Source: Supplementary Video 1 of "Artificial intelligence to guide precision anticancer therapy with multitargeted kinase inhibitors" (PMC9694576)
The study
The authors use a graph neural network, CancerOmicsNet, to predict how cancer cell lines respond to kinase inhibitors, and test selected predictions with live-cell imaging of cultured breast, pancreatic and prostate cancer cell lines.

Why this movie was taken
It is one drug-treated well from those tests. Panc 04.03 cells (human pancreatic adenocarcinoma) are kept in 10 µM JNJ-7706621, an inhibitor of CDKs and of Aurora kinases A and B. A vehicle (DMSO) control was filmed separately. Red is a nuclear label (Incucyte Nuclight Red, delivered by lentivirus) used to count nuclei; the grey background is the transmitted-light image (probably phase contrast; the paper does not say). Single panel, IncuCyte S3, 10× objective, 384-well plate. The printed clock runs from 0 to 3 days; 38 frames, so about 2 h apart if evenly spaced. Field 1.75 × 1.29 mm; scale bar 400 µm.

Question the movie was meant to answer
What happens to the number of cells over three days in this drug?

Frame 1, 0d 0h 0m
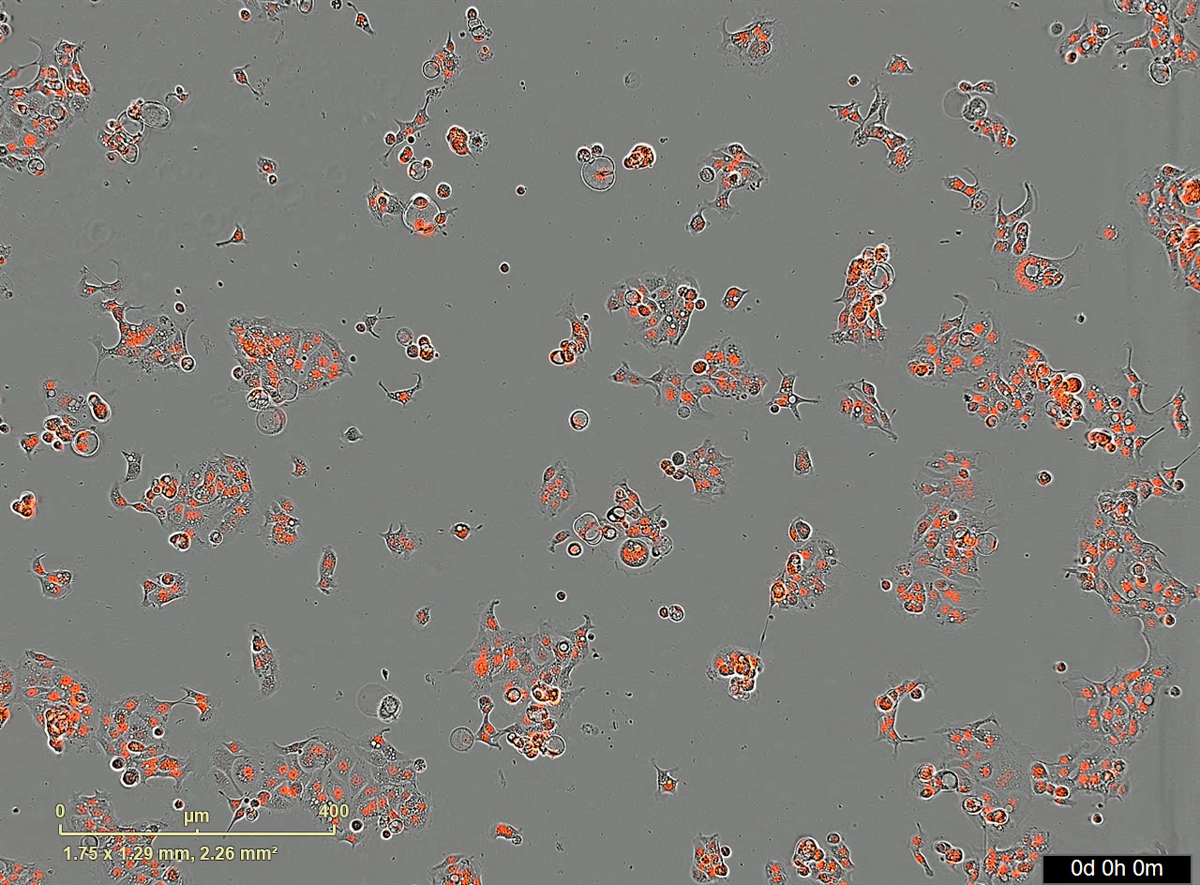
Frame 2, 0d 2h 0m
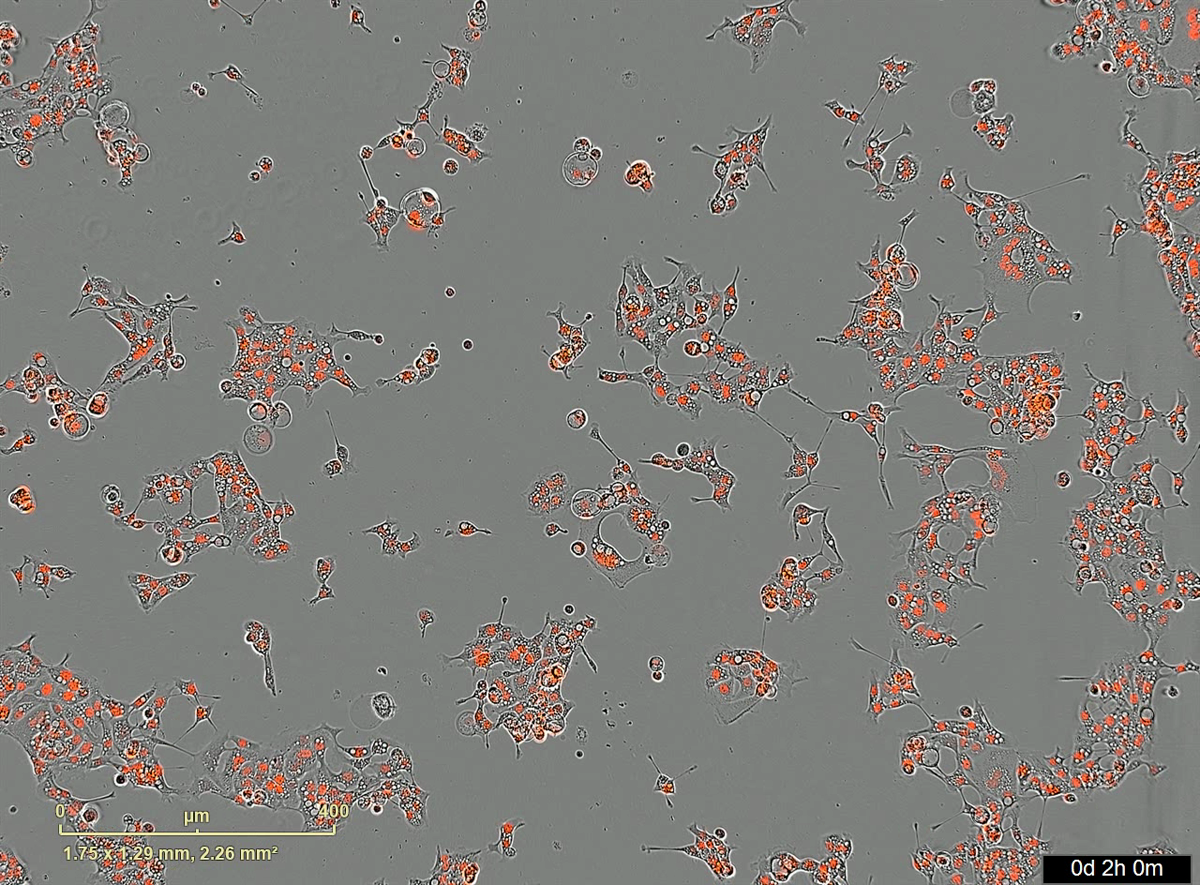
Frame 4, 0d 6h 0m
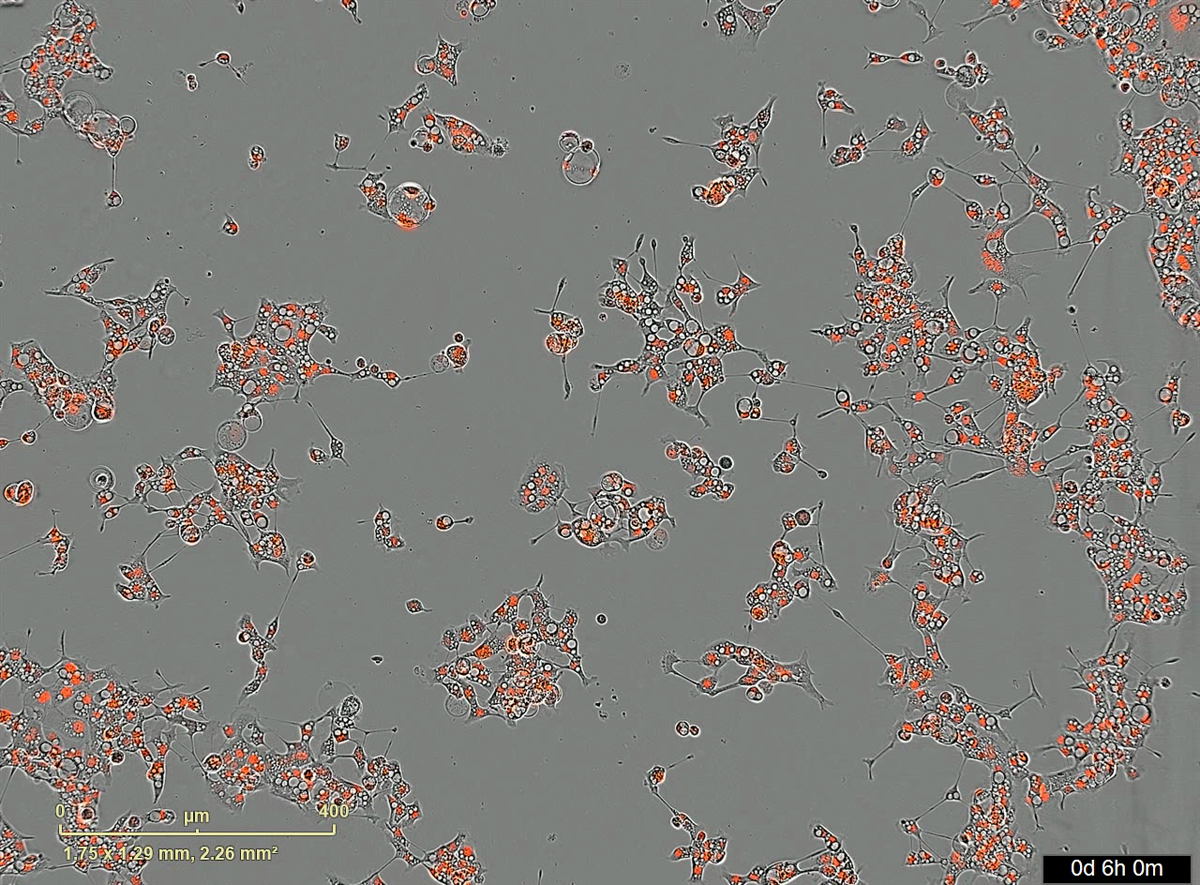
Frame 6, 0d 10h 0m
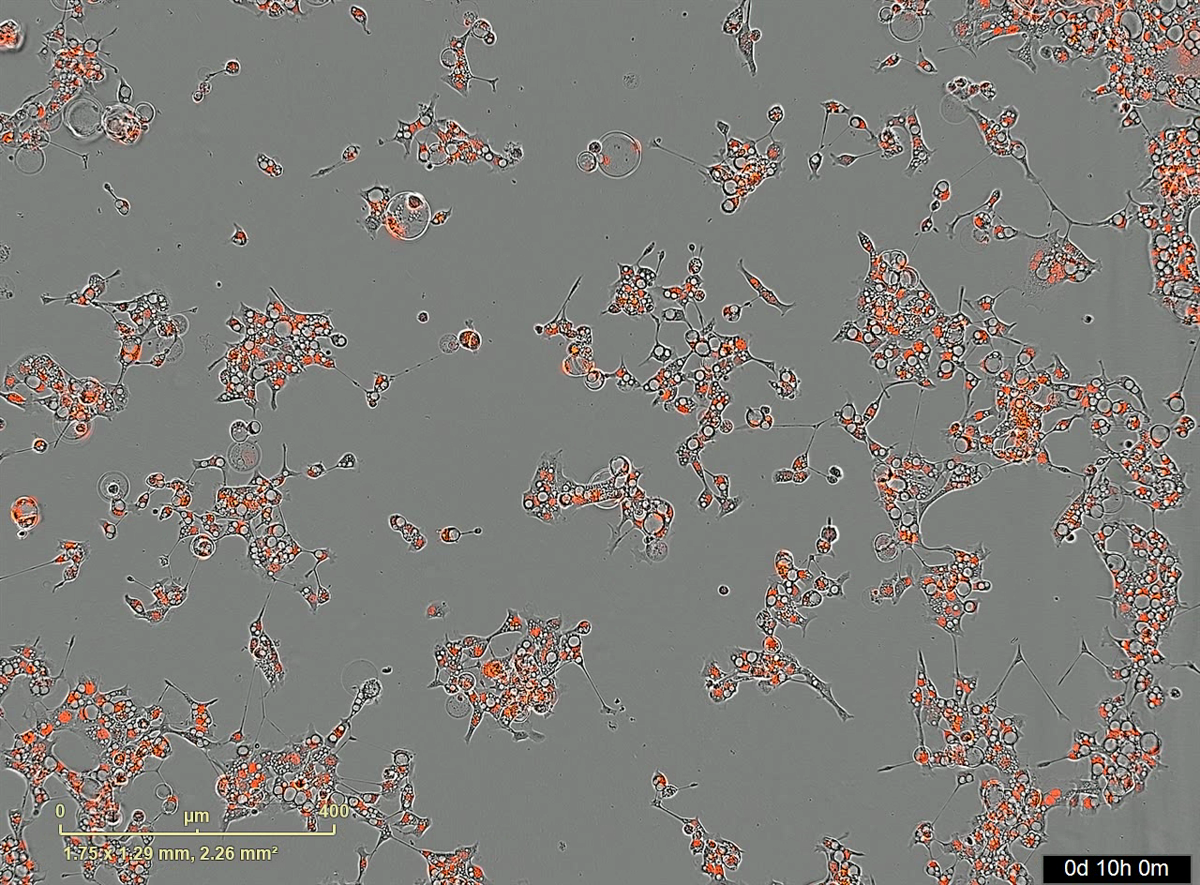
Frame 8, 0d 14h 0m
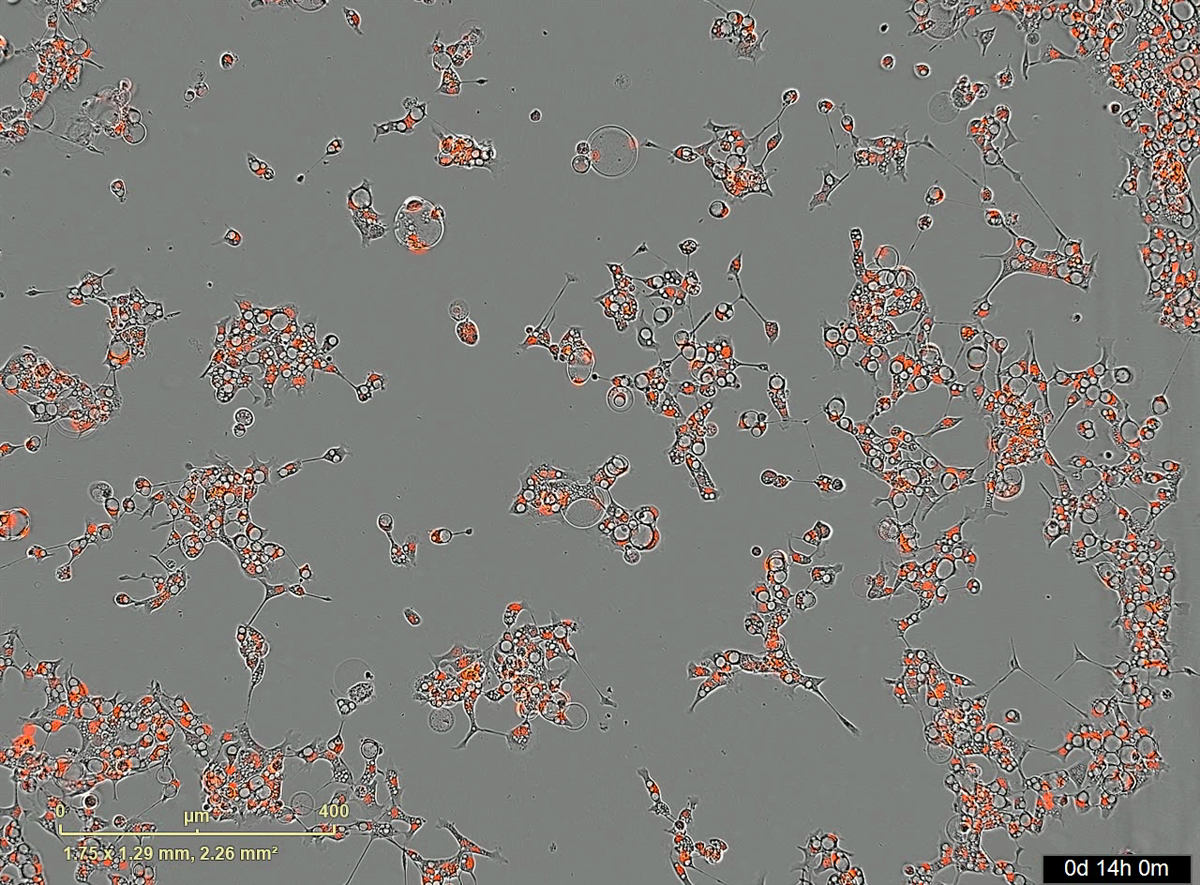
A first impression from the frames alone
Culture-wide vacuolation begins within two hours, then many small vacuoles become fewer large ones. Seen: by 2 h the cells are packed with clear round vacuoles that were fewer and smaller at 0 h, and by 10-14 h many match or exceed a nucleus and press it into wedges. From the earlier notes, the vehicle and PP1 wells show only scattered vacuoles this early. Established: CDK/Aurora block acts through the cell cycle and should not change most cells of an unsynchronised culture in 2 h, whereas loss of PIKfyve activity or blocked endolysosomal recycling can swell compartments this fast. Inference: JNJ-7706621 at 10 µM has a second, cell-cycle-independent action on endolysosomal or macropinocytic traffic. That could contribute to the anticancer effect and would not be expected from its named targets.

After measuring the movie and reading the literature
Drug fills pancreatic cancer cells with vacuoles early
In one filmed well, pancreatic cancer cells in 10 µM of a cell-cycle drug gained many clear bubbles within about two hours of the first image, and these became fewer and bigger by half a day, far beyond the vehicle well; which membranes and which drug target are involved was not tested.

The tests that would name the cause could not be run: no organelle marker, no fluid tracer, no PIKfyve assay, no unrelated CDK/Aurora inhibitor, no second well. What follows is one well at one dose.

In that well, Panc 04.03 cells in 10 µM JNJ-7706621 go from flat islands with faint granules at nominal 0 h to many ring-bounded clear vacuoles at 2 h, then to fewer vacuoles that look as large as nuclei by 10-14 h. A closed-ring detector gives 0.42, 0.95, 1.27 and 0.95 vacuoles per nucleus at 0, 2, 6 and 14 h with nuclear number steady; DMSO gives 0.19-0.32 and PP1 0.16-0.20. The first step appears in 19 of 20 tiles. From 6 to 14 h vacuoles below 5 µm fall from 451 to 275 and those of 12 µm or more rise from 27 to 75. Shuffled crops agree for 2 and 12 h combined, 14/20 against 3/20.

Some results go against a stronger statement. By eye, frame 1 versus 2 alone is not significant (p=0.14). Half to two thirds of nuclei, not nearly all, have a detected vacuole close by at 2-6 h. DMSO cells also enlarge some vacuoles, and volume per nucleus from 6 to 14 h grows by a similar factor there, though from a level about seven times lower. The detector put the JNJ well at twice DMSO at 0 h. Dust contrast differs slightly between frames 1 and 2 although nuclear sharpness does not, and cell contraction may exaggerate the first step. A rejected first detector ranked PP1 above JNJ at baseline.

The inference that this is too fast for a mitotic block is reasonable. A rapid action on endolysosomal or endocytic membranes fits best. PIKfyve is a plausible route: apilimod vacuolates cells within 40 min, p38 inhibitors do so off-target, and PIKfyve loss vacuolates pancreatic cancer cells. Interphase CDK effects, macropinosome accumulation and exaggeration of vacuolation already present in vehicle remain open. PP1 lowers relative counts similarly without vacuoles, against generic toxicity.

The source paper counts nuclei; its text as searched does not mention vacuoles, Fig. 5 plots counts and Fig. 6 shows only 0 and 3 days. Kinase-inhibitor vacuolation is known, nearest in PMC10803372. What is left as new is this drug in this cell line with this time course.

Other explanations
1. Macropinosome accumulation (methuosis-like), 20%: phase-lucent enlarging vacuoles fit (openings only); no fluid-phase tracer, so not separable here.
2. On-target interphase CDK (e.g. transcriptional) effect or general early stress, 20% combined: CDK block can act outside mitosis, so speed does not prove off-target. Against generic toxicity: PP1 lowers relative counts about as strongly (Fig. 5D) without vacuoles; one comparator drug only.
3. Focus or contrast change, 5%: nuclear sharpness unchanged, but dust differs somewhat between frames 1 and 2 and cells contract by 2 h, which could exaggerate the first step. It does not explain growth over the next 12 h.
4. Well or position artefact, 10%: the well was about 2x DMSO at frame 1 by detector, and there is no replicate. Against: the 0-2 h step in 19 of 20 tiles.
5. Acceleration of vacuolation that these cells already do in vehicle, 15%: DMSO cells form and slowly enlarge some large vacuoles too.
6. Lysosomotropic trapping, <10%: the drug lacks a strongly basic amine (established chemistry, untested here).
Shares overlap and are not meant to sum to 100.

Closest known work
Nearest opened: PMC10803372 (passages): SB203580/SB202190 rapidly vacuolate DU145, HCT116 and others via off-target PIKfyve plus p38. Same: kinase inhibitor, vacuolation. Different: drug class, 50 µM, mechanism tested there.
PMC12176661 (opened, passages): PIKfyve inhibitors, degrader or knockdown vacuolate PDAC cells; LAMP1-positive vacuoles; Panc 04.03 among its lines. Different: selective PIKfyve agents.
PMC6150535 (opened, passages): apilimod, HEK293, vacuoles in 20-40 min.
PMC6897291 (opened, word search): JNJ-7706621 in lymphoma, no match for vacuol-, morpholog-, lysosom-. PMC8469531 (opened, passages): analogues, no vacuoles returned. PMC9927324 (opened, passages): an inhibitor abbreviated JNJ in HepaRG, no vacuoles returned.
PMC6169148, PMC3118192: not opened, openings only.
Left as new: this drug, this cell line, this time course.

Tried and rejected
First blob detector circled halos and ranked PP1 baseline above JNJ; replaced by a closed-ring detector with overlay check. Focus, shift and dust checked: nuclear sharpness unchanged, dust slightly different, shift test weak because of the static overlay. PI-103/HCC70 is a weak negative: mostly rounded cells and debris. Rising total volume as a drug-specific sign of coarsening: rejected, since per nucleus it rises similarly in DMSO from 6 to 14 h. Searches for a prior report found none.

